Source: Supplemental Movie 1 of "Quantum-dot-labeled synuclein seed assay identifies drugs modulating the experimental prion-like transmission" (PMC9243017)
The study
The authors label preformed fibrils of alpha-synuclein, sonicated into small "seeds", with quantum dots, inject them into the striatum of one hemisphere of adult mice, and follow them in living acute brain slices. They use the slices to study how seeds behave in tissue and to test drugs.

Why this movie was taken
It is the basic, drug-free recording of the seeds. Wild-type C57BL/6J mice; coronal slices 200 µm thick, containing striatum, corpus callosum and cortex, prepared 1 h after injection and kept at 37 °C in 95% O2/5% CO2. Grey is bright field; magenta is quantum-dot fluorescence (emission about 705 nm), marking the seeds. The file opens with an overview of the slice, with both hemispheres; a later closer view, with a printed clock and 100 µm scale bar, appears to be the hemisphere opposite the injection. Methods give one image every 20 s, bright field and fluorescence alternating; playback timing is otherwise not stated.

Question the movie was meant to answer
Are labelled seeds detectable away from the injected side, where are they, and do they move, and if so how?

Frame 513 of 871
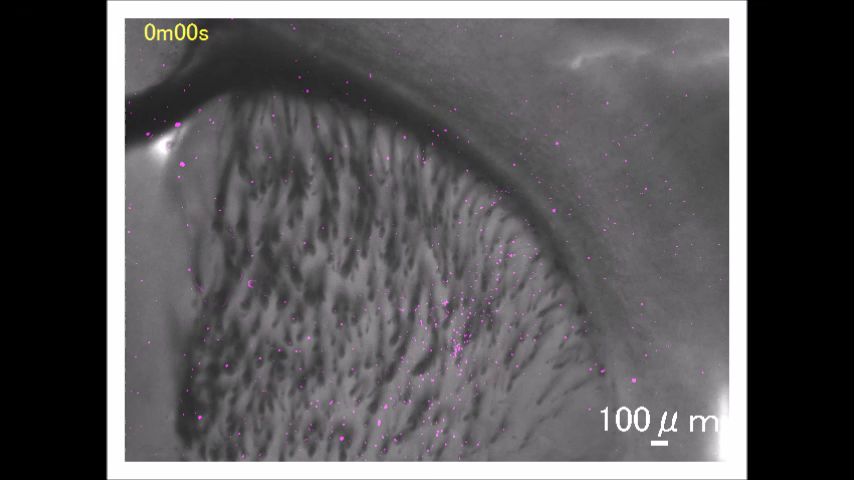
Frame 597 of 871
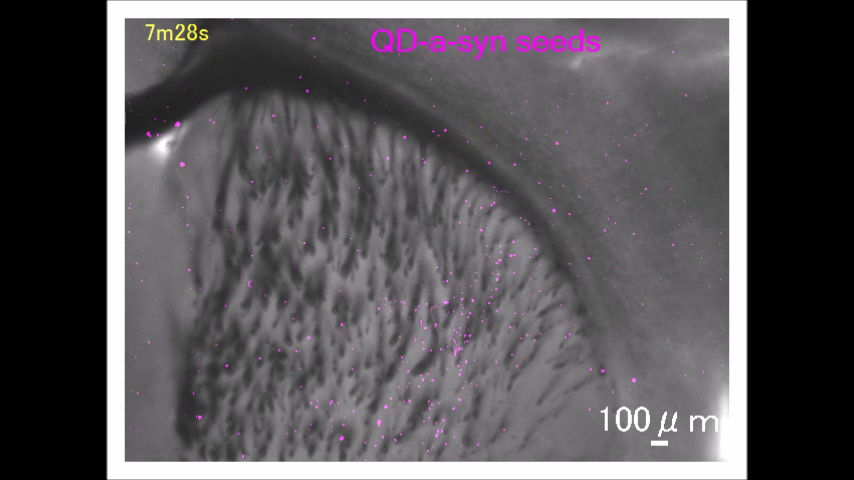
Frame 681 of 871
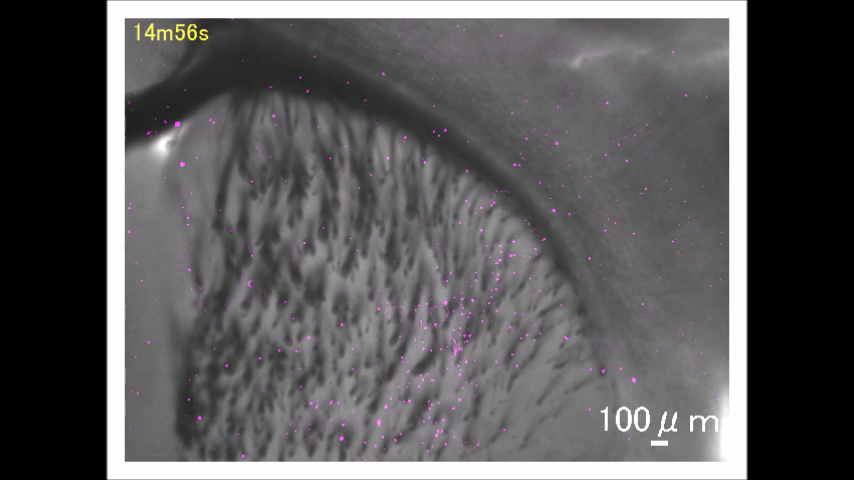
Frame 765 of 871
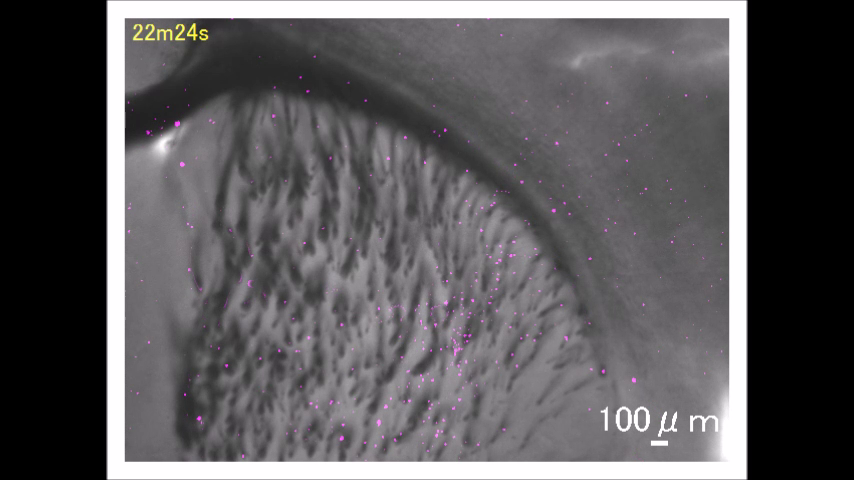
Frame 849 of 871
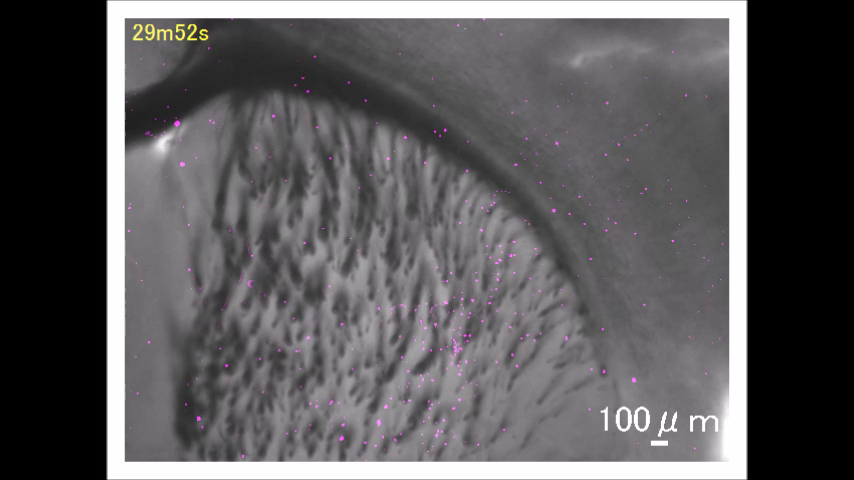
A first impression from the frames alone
All clear callosal runs lead away from the midline, with no clear return traffic or sustained reversal. Seen: over ten runs share the lateral direction. Known: the callosum carries axons of both polarities, and cortical neurons of the opposite hemisphere send crossed axons to the injected striatum. Inference: uptake at those terminals followed by retrograde transport would give one-way lateral traffic here. Anterograde cargo entering from the injected side through damaged or local axons would look the same, as would fluid moving away from the midline. Strong polarity would mean the seed, or the compartment carrying it, is sorted to one motor class.

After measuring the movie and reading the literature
Moving seeds nearly all leave the midline
On the uninjected side of one brain slice, all 25 tracked runs of labelled synuclein seeds along the corpus callosum went away from the midline, which fits the one-way axonal transport that the authors propose, but the movies cannot show that the seeds are inside axons or exclude fluid flow.

Needed but unavailable: no axon is labelled and no inert tracer is imaged, so the mechanism cannot be settled from these movies.

Quantum-dot-labelled alpha-synuclein seeds were injected into one striatum and followed in the callosum of the opposite hemisphere. The first reader saw that all clear callosal runs lead away from the midline. In movie 1 that holds for 25 of 25 tracks, perhaps 12-18 independent seeds because some tracks are fragments. Only 14 steps went backwards against 532 forwards, and the largest retreat was 20 um. Slice drift is negligible. All ten artificial medial runs added to the images were recovered, so a comparable return stream would have been seen.

The other movies lean the same way but less strictly. Before drug, movie 2 gave 72 of 74 tracks lateral and movie 4 gave 155 of 178. Movie 4's 23 medial tracks show no peak in the displaced correlation, but simulated linking error did not reproduce them, so some may be real. Movie 3 was too fast to link; its correlation is almost wholly lateral, and the lateral excess is gone with the dynein inhibitor, in one slice.

The best reading is the authors' own: uptake at terminals near the injection, then dynein-driven transport towards cell bodies in the opposite cortex. It rests mainly on their inhibitor data. Uptake site, axon identity and motor are untested here. Fluid flow remains the chief rival. For it: streamline-like lanes, millimetre-long runs without reversal, fastest movement in mid-tract, and related speeds at one place, including at the same moment in the dynasore and riluzole segments. Against it: same-moment neighbours differ more than random pairs in movie 1 and movie 2 before drug, from few pairs, and movie 1 tracks share no fluctuation, a test without positive control.

The paper already states the direction and calls it retrograde; a reviewer writes 'mainly'. Fig. 3e-h sets each direction to 100% before drug, so how one-sided the traffic is cannot be read there. Supplementary figures were not opened and might show it. A retrograde bias of fibrils is also known in cultured neurons. What remains new is a count. Whether some reported return runs are linking errors is an open caution: simple linking makes 5-16% false backward steps in simulation, but that does not explain a selective kinesin-inhibitor effect. Retrograde labelling, an inert tracer and faster imaging would decide.

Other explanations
(1) Fluid moving away from the midline or along the tract, about 23%. FOR: single direction, streamline-like lanes; movie 1 fastest in mid-tract (0.12/0.54/1.00/0.49/0.33 um/s, dorsal to ventral); movie 1 seeds in one place at other times have related speeds (r 0.46; 2.0-fold vs 3.4-fold for random pairs); seeds in one place at the same time are somewhat alike in movie 2 dynasore (r 0.21; 1.8 vs 2.0-fold; 12 track pairs) and movie 4 riluzole (r 0.40; 1.8 vs 2.1-fold; 10 pairs). AGAINST: in movie 1 and movie 2 pre, same-place same-time speeds differ more than random (4.7 vs 3.4-fold, 5 pairs; 2.9 vs 2.6-fold, 18 pairs); no shared speed fluctuation in movie 1 (mean r -0.06 over 26 pairs, p 0.83), but that test was not shown to detect a real common flow, and steady flow would pass it. Depth is collapsed, so layered flow is not excluded. The paper's motor drugs and QD-only and monomer controls argue against flow. (2) Anterograde cargo in axons of injected-side neurons, about 13%: same direction; against it STLC spares these runs and Chil D reduces them, if the drugs are specific. (3) Drift, linking or missed medial runs, about 4%: drift negligible, artificial medial runs recovered.

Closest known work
Nearest: PMC9243017 (source, opened): same direction, same retrograde interpretation. What is left is only the count: how one-sided net traffic is in the four supplied movies, which I did not find printed. PMC12009960 (opened): human neurons in microfluidic devices, retrograde PFF transport at least 4 times more efficient than anterograde; same bias, culture not tissue. PMC6145187 (opened): mouse striatal injection and callosotomy; bidirectional axonal transport inferred from later pathology, not live runs. PMC4789229 (opened): mouse cortical neurons, fibrils carried both ways. PMC11134632 (abstract opening only): optic nerve autophagic vesicles, 85% of moving ones retrograde. PMC4593194 (abstract opening only): interstitial fluid convection towards the ventricles, relevant to flow.

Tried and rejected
Drift: negligible. Missed medial runs: artificial runs recovered, movie 1 only. Pulsatile common flow: no shared fluctuation, no positive control. Steady single-layer flow: mixed, for in some segments and against in others, so not rejected. Medial tracks of movie 4 as pure linking error: not established. Movie 3 pre was not linked because steps of about 28 px compare with seed spacing. Backward steps in the other segments: movie 2 pre 64 of 747 moving steps, dynasore 50 of 535, movie 4 pre 147 of 1443, riluzole 13 of 521. Not done: size against speed, direction counts in cortex.

